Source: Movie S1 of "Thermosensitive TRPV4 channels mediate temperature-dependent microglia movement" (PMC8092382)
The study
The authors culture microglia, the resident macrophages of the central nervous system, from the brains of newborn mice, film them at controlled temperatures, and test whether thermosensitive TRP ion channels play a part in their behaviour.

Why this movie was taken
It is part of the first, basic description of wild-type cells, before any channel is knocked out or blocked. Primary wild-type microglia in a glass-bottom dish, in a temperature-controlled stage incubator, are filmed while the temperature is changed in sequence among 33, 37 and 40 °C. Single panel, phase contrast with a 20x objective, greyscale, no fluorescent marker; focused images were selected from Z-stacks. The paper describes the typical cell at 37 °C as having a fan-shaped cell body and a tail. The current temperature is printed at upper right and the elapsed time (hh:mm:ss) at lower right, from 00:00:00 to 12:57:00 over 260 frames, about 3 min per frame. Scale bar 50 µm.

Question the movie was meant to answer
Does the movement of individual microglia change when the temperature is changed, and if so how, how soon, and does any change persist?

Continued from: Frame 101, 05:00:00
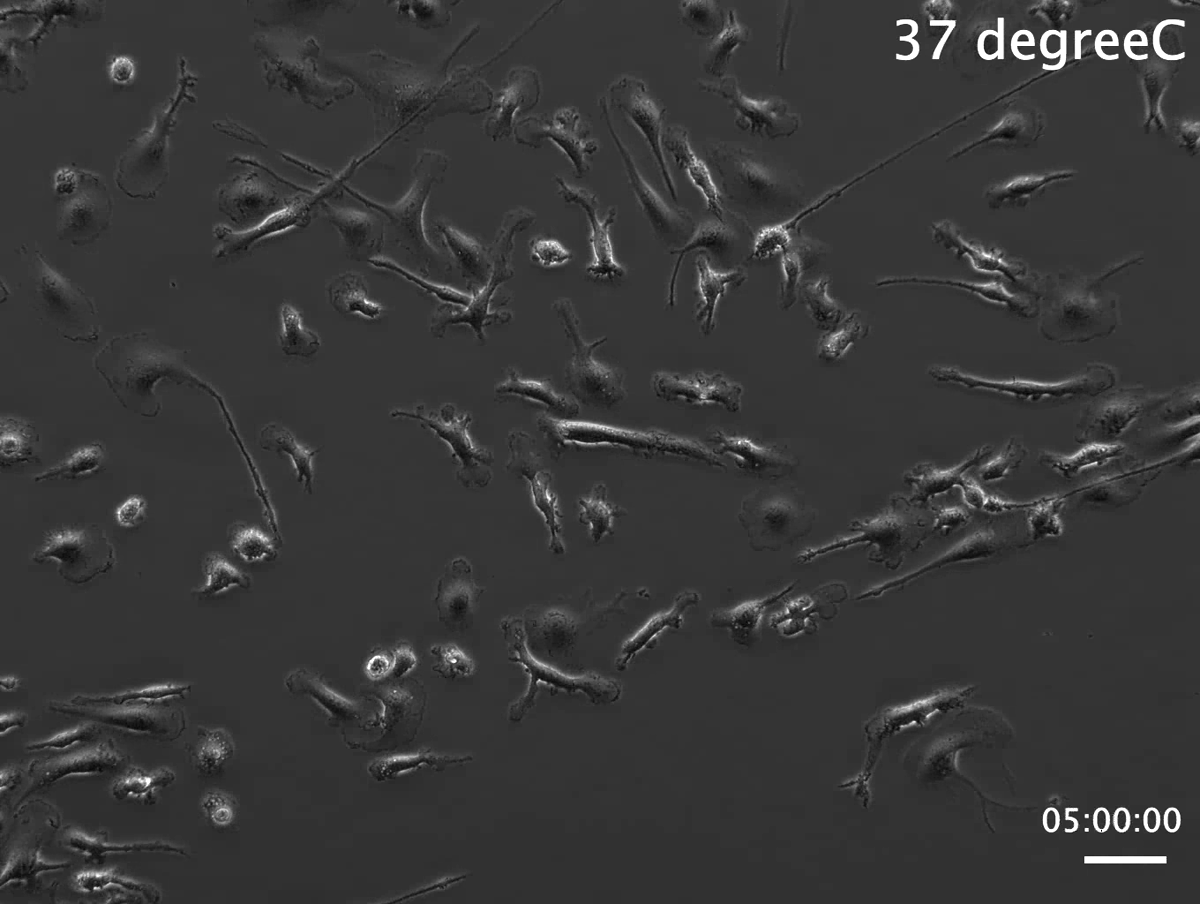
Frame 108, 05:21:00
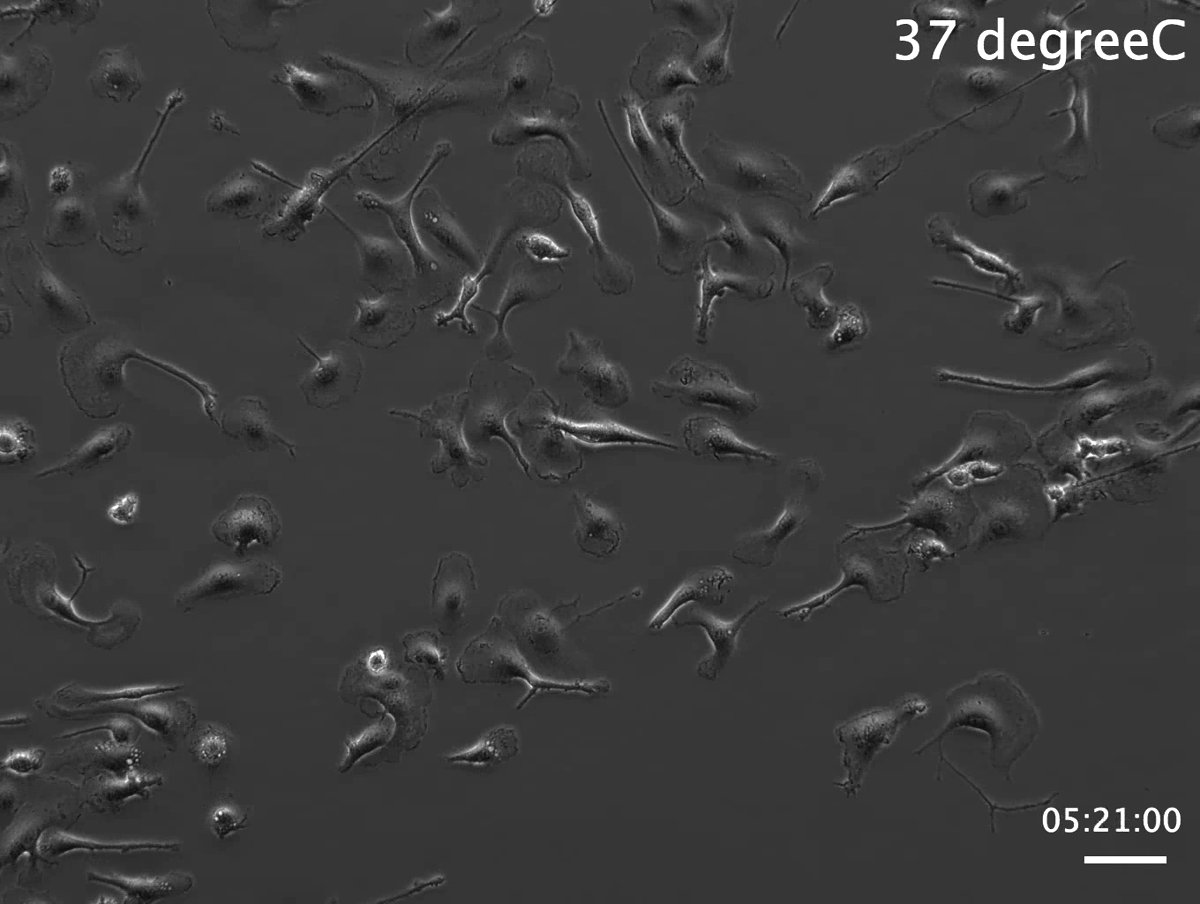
Rewarming speeds the microglia up and tips them back toward spreading, roughly the opposite of the cooling response and on a similar timescale. Average displacement climbs from about 0.7 µm/min before the step to 1.1–1.2 by 05:06–05:12, close to its first 37 °C value. Shape follows: little has changed by 05:06, but by 05:12 to 05:21 many narrow, spiky bodies have smoothed and flattened behind broad lamellae, including cells in the crowded band. The long cell at lower right, fanless through most of the cold period, also shortens and broadens. Some cells had recovered while cold, but the population had not, so this synchrony points to temperature, and the opposite responses make simple disturbance a weaker explanation for the collapse. Probably actin protrusion and adhesion gain over contraction; TRP involvement remains untested.

Contractility stays effective too. The long-tailed cell on the left brings its tail tip forward about 85 µm, roughly 4 µm/min. At upper right, a rounded cell draws back along its thread until 05:15, then spreads a lamella on that side by 05:18, apparently reversing polarity.

Some narrow or round cells barely respond.

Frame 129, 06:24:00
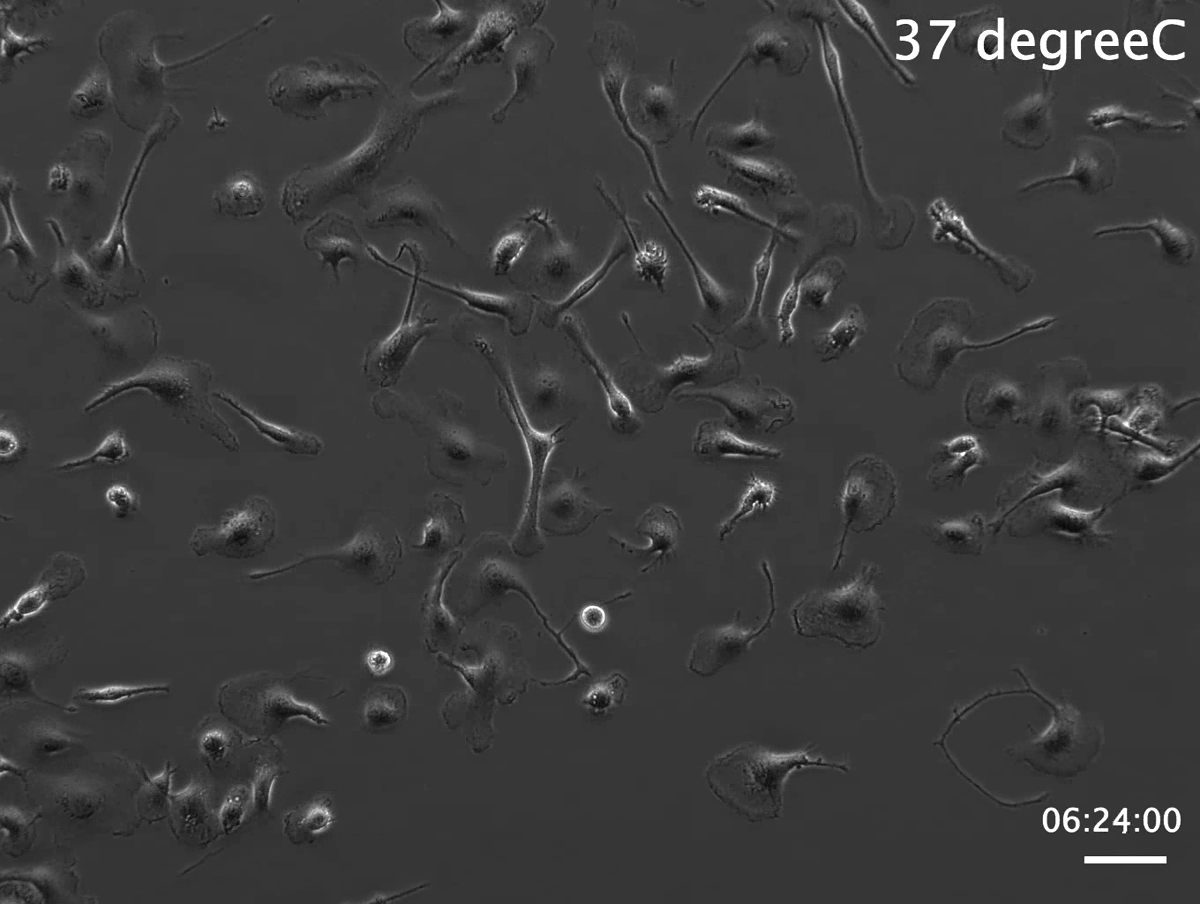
The spread, faster state regained on rewarming persists through a full hour at 37 °C, so it was not a brief rebound. Average displacement holds near 1.2 µm/min, almost the level of the first 37 °C period. Most microglia keep smooth lamellae, and several leave the crowded band for the open space beside it. The spiky cell at the lower right forms a fan after 05:42 and advances its front about 80 µm by 06:24, close to the original 2 µm/min.

Its neighbour curves round while its tail tip stays anchored, so its thread, now roughly 180 µm long, is left as an arc along its path. Late rear release probably explains this.

Polarity still turns over: a cell leaving the band stretches between opposing fans at 05:54, then withdraws the upper one by 06:03. A few other cells are spiky at 06:24, without a synchronous collapse, matching baseline fan turnover. A bright pair in the band stays adjacent after 05:30, probably daughter cells, while a round cell appearing by 06:03 remains single.

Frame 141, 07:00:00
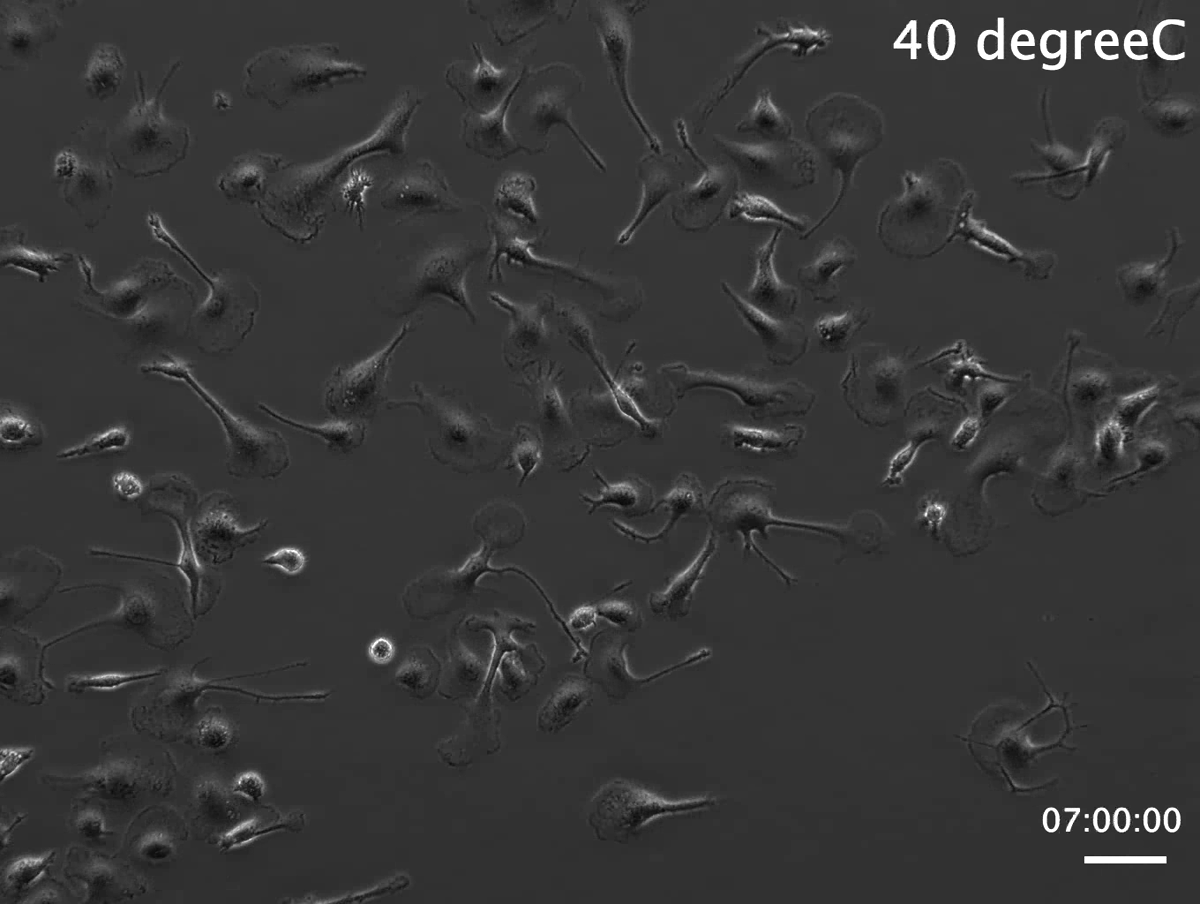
The last half hour at 37 °C supplies a motile, spread baseline for the warming step: the 40 °C label appears only after 06:54, so these changes cannot be credited to heat. Average displacement is still about 1.2 µm/min, and no synchronous response is visible by 07:00. The isolated cell below the main group draws in its tail by 06:36, advances its front about 70 µm overall (again near 2 µm/min) and forms a new tail.

Rear release reshapes others. A very long cell at the upper right pulls its rear forward by roughly 100 µm while its front gains little, ending as a compact fan; myosin contraction probably overcame rear adhesion. The lower-right cell curls back toward its own arc-shaped thread, which is replaced by short, branched processes.

The cell below centre that rounded at 06:03 stays single until 06:30 and becomes a pair by 06:36, so it was in mitosis and took about half an hour from rounding to separation. At least one daughter begins to spread by 07:00.

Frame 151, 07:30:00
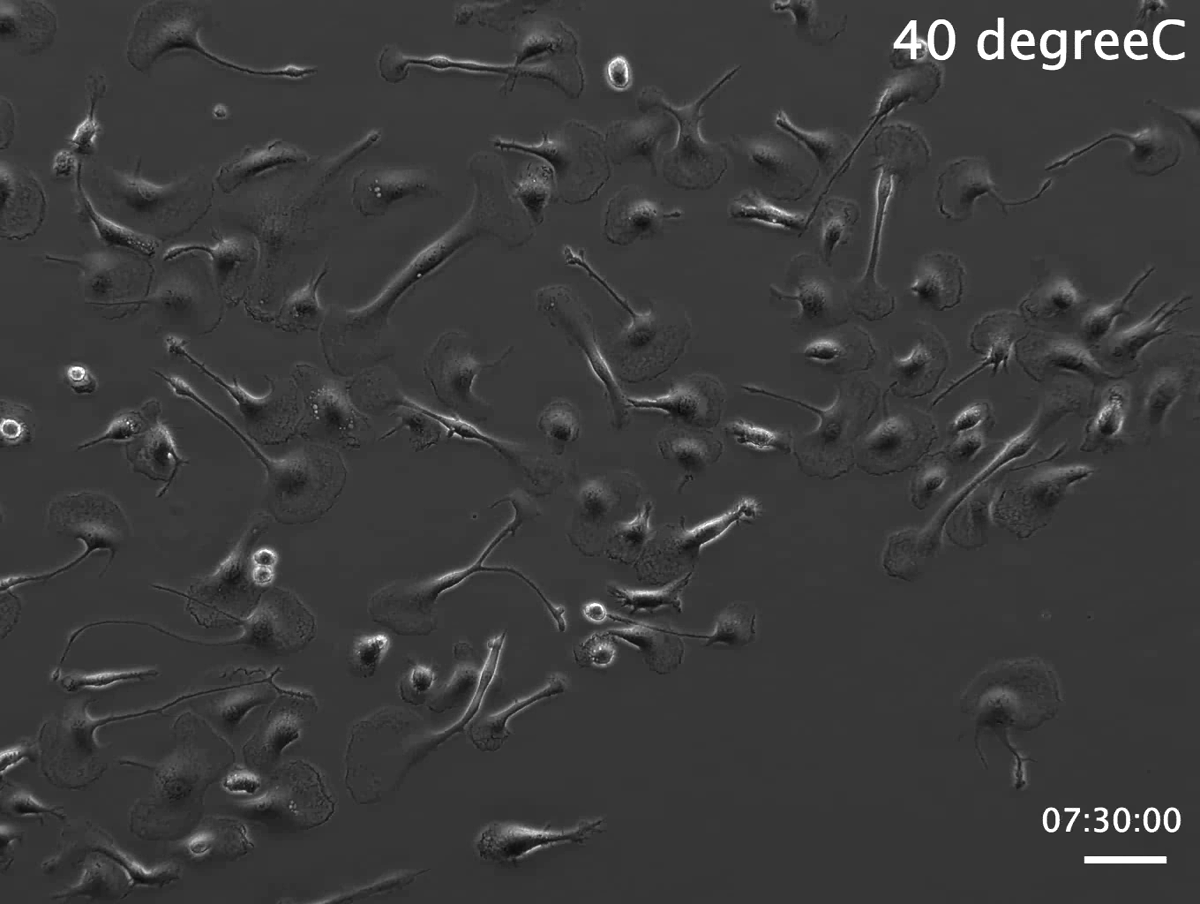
At 40 °C the microglia stay spread and move faster: fans advance, rears snap in, and no population-wide collapse follows the step. Average displacement rises from about 1.2 to 1.5 µm/min within roughly ten minutes of the label change. Since warming does not reproduce the cooling response, disturbance becomes a still weaker explanation for that collapse.

The isolated cell below the main group advances its front nearly 70 µm in 30 min, about 2.3 µm/min, slightly above its pace at 37 °C. Its tail tip barely moves until 07:09, then jumps forward about 70 µm by 07:15. A branched cell near the centre forms a fan on its lower left side and pulls in its opposite end by about 40 µm between 07:24 and 07:30. Probably heat speeds actin turnover, myosin and adhesion release, although rear release is episodic at 37 °C too.

Several cells are stretched between opposing lamellae, so strong protrusion need not mean net travel. The lower-right cell replaces its branches with a fan and single tail. Division continues: a round cell becomes a pair by 07:21.

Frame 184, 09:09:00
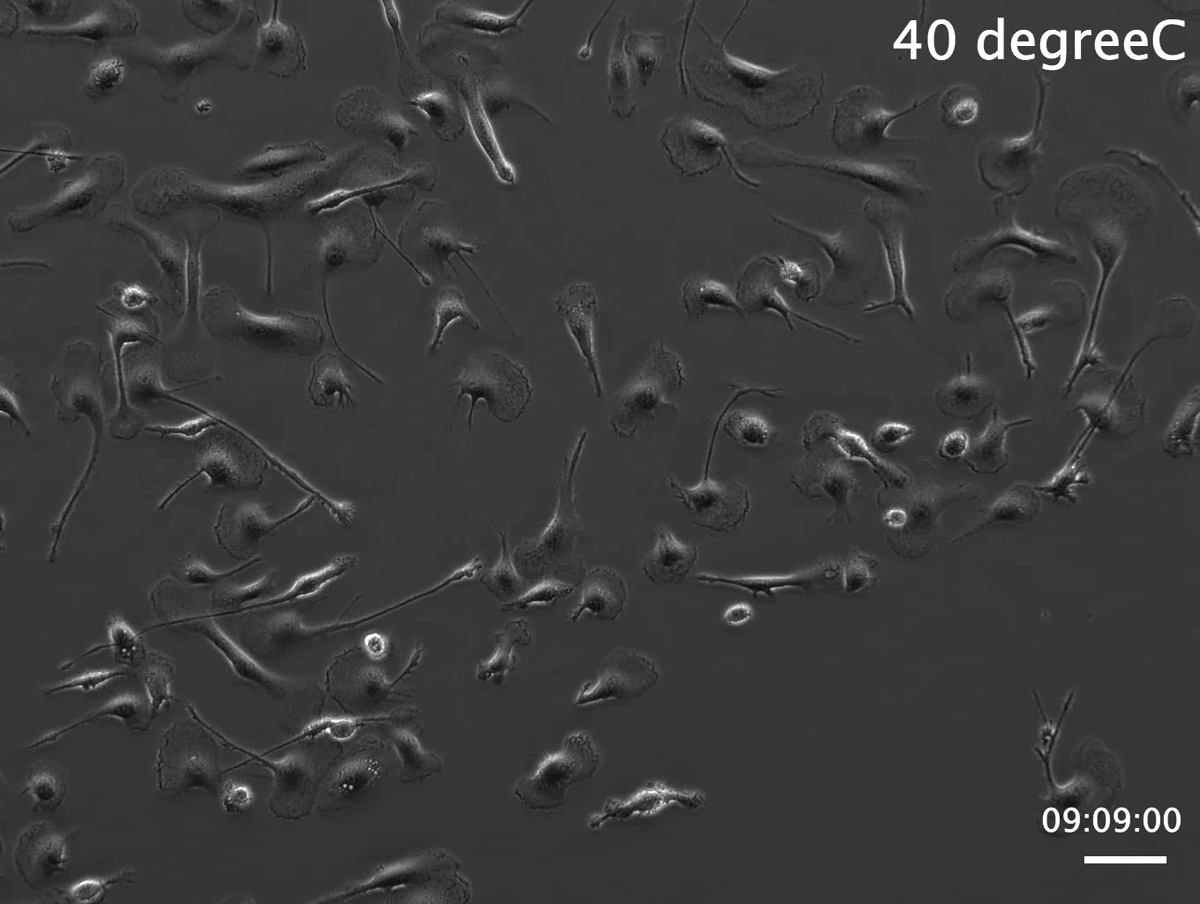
Just over two hours into 40 °C, the microglia still spread and migrate and no collective collapse has followed. Average displacement stays near 1.5 µm/min, so the faster state outlasts the warming step. Strong protrusion does not guarantee travel, though. A left-hand cell with a curved thread advances its body about 120 µm by 08:36, near 1.8 µm/min and no faster than some cells at 37 °C. Its rear anchor holds while the thread stretches to roughly 200 µm; then the fan is gone by 08:54, and the body is pulled back some 70–85 µm toward the tail by 09:09. Probably myosin tension wins once front adhesion fails, though retreat by active contraction is equally possible.

The lower-right cell bends its fan into a crescent and turns nearly in place around its own thread. From about 08:45 it holds that fan while a second, small lamella grows out on the opposite side; by 09:00 this rival has withdrawn to a bare process and the original fan continues, another contest between fronts.

Proliferation also tolerates the heat: the earlier paired daughters flatten by 08:18, and a round cell near the upper edge becomes a pair by 07:48. Another stays round and single from 08:03, so it may be arrested, dying or simply unattached.

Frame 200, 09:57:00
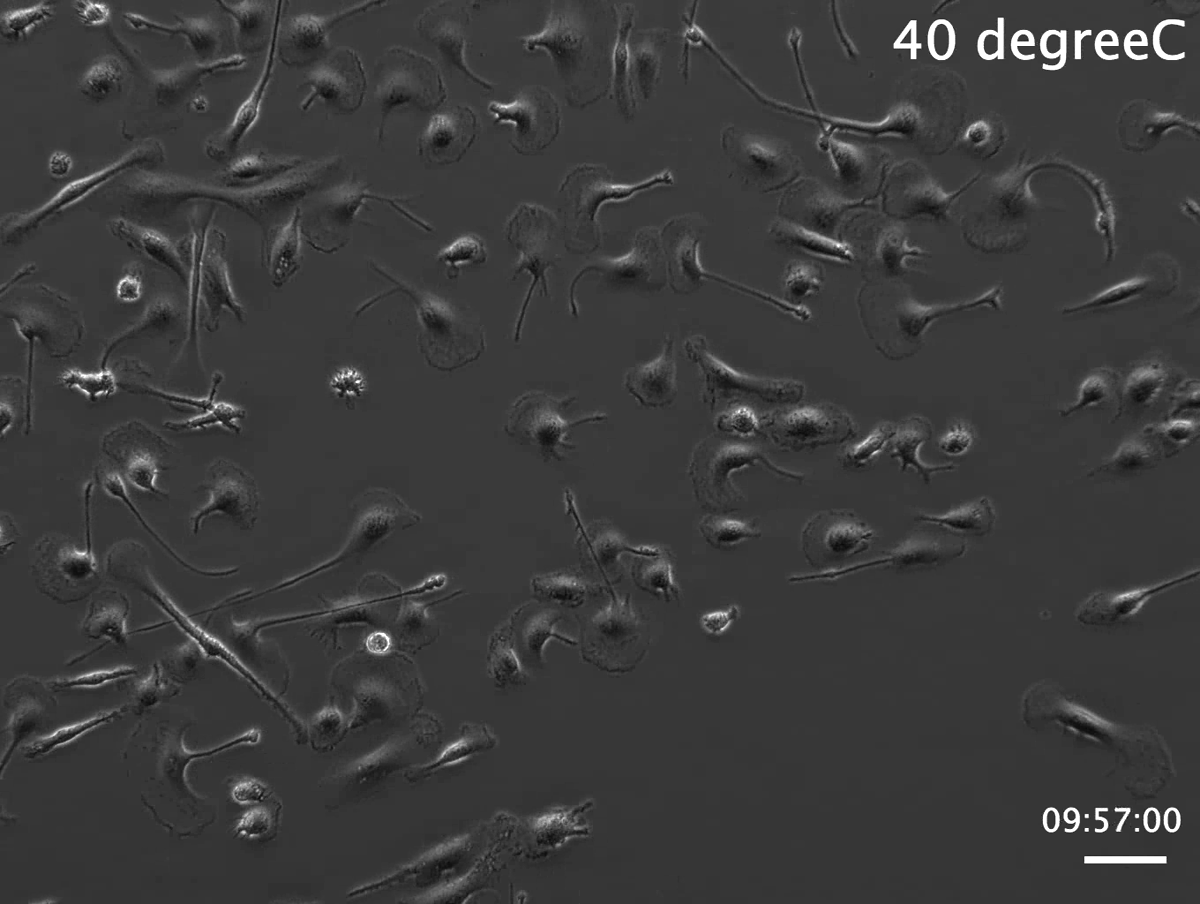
Three hours into 40 °C, the microglia are still crawling, stretching and snapping in, with no collective collapse, and average displacement holds near 1.5 µm/min, so the active state shows no obvious adaptation.

Below the crowded band, one cell plays out a tug of war. From 09:18 it stretches between two opposing fans; the lower one gains about 40 µm by 09:33 (nearly 3 µm/min) and the cell reaches roughly 105 µm. The upper fan shrinks by 09:33 and is a spiky stub at 09:36, and the whole upper half is gone by 09:42, leaving a compact fan heading down. Probably its adhesions fail once the lamella is lost and stored myosin tension pulls it in almost at once. At upper right, a fan swings sideways and its rear follows only after 09:33, bending the tail into an arc.

Activity still need not mean travel. A cell in the central gap alternates nearly in place between spiky and spread, spiky at 09:18, 09:42 and 09:57, as if contraction and protrusion take turns. The lower-right cell draws in its branched tail by 09:33, re-spreads, then stretches between opposing lamellae.

At lower left, a tailed cell crawls up to a rounded one, touches it by 09:54 and rounds up beside it. The resulting bright pair is thus a contact between two cells, not a division.

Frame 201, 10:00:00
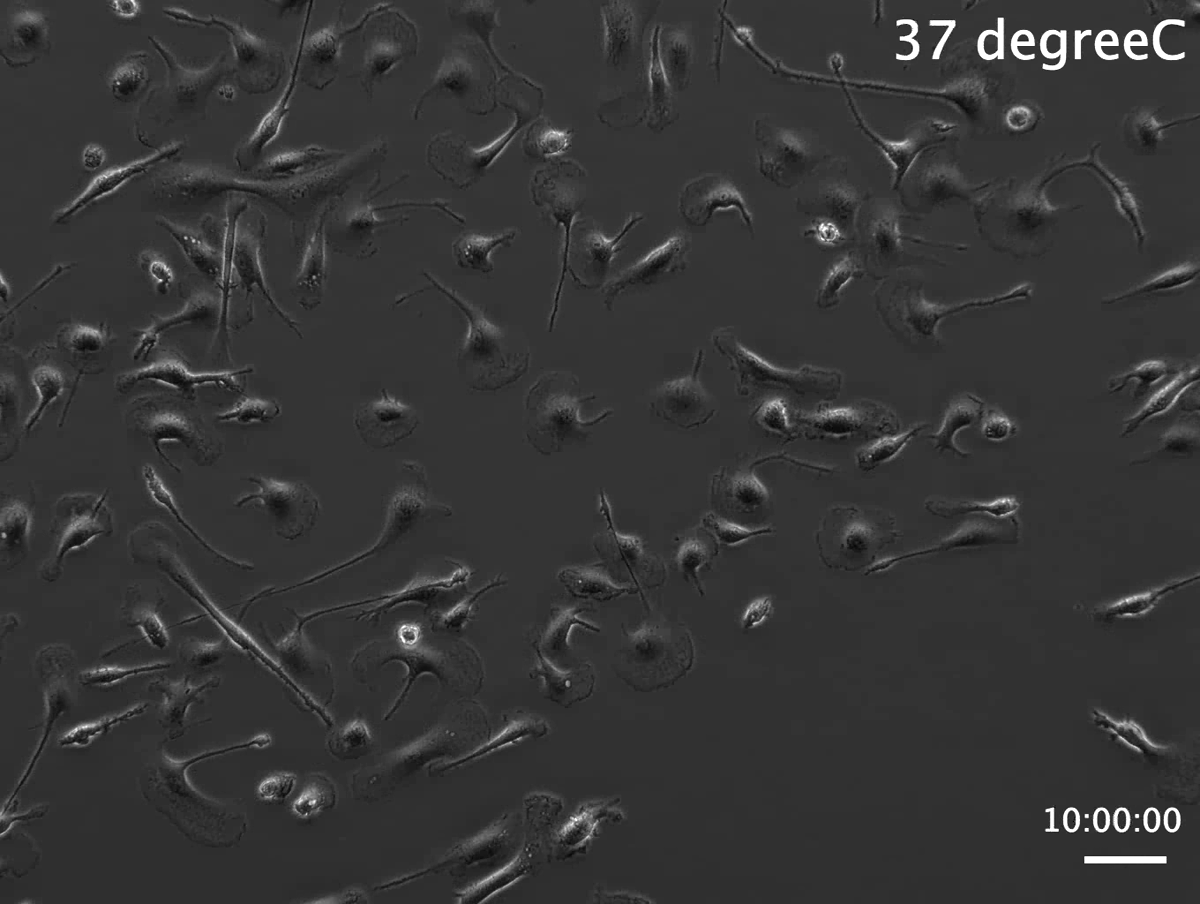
At the 37 °C label the microglia show no uniform response; gains and losses of lamellae are mixed. The lower-right cell withdraws the upper of its two opposing lamellae into a spiky rear but keeps the lower fan, which now leads. Its tailed neighbour above shrinks its fan almost completely, and a cell with a curved tail on the left collapses to a slender body. Meanwhile a round, spiky cell left of centre flattens into a small fan, so weak attachment there was reversible, and most cells stay spread.

These shifts could be an early, uneven effect of cooling, probably contraction briefly outweighing protrusion, or ordinary turnover. Timing is doubtful: after allowing for a shift of the whole field, several fronts or tails still move about 20 µm, or 7 µm/min over 3 clock minutes, far above earlier crawling speeds. Across all cells the change equals about ten minutes of ordinary movement at 40 °C, so an unrecorded pause is likelier than sudden acceleration.

The rounded pair at lower left, formed by contact, stays together.

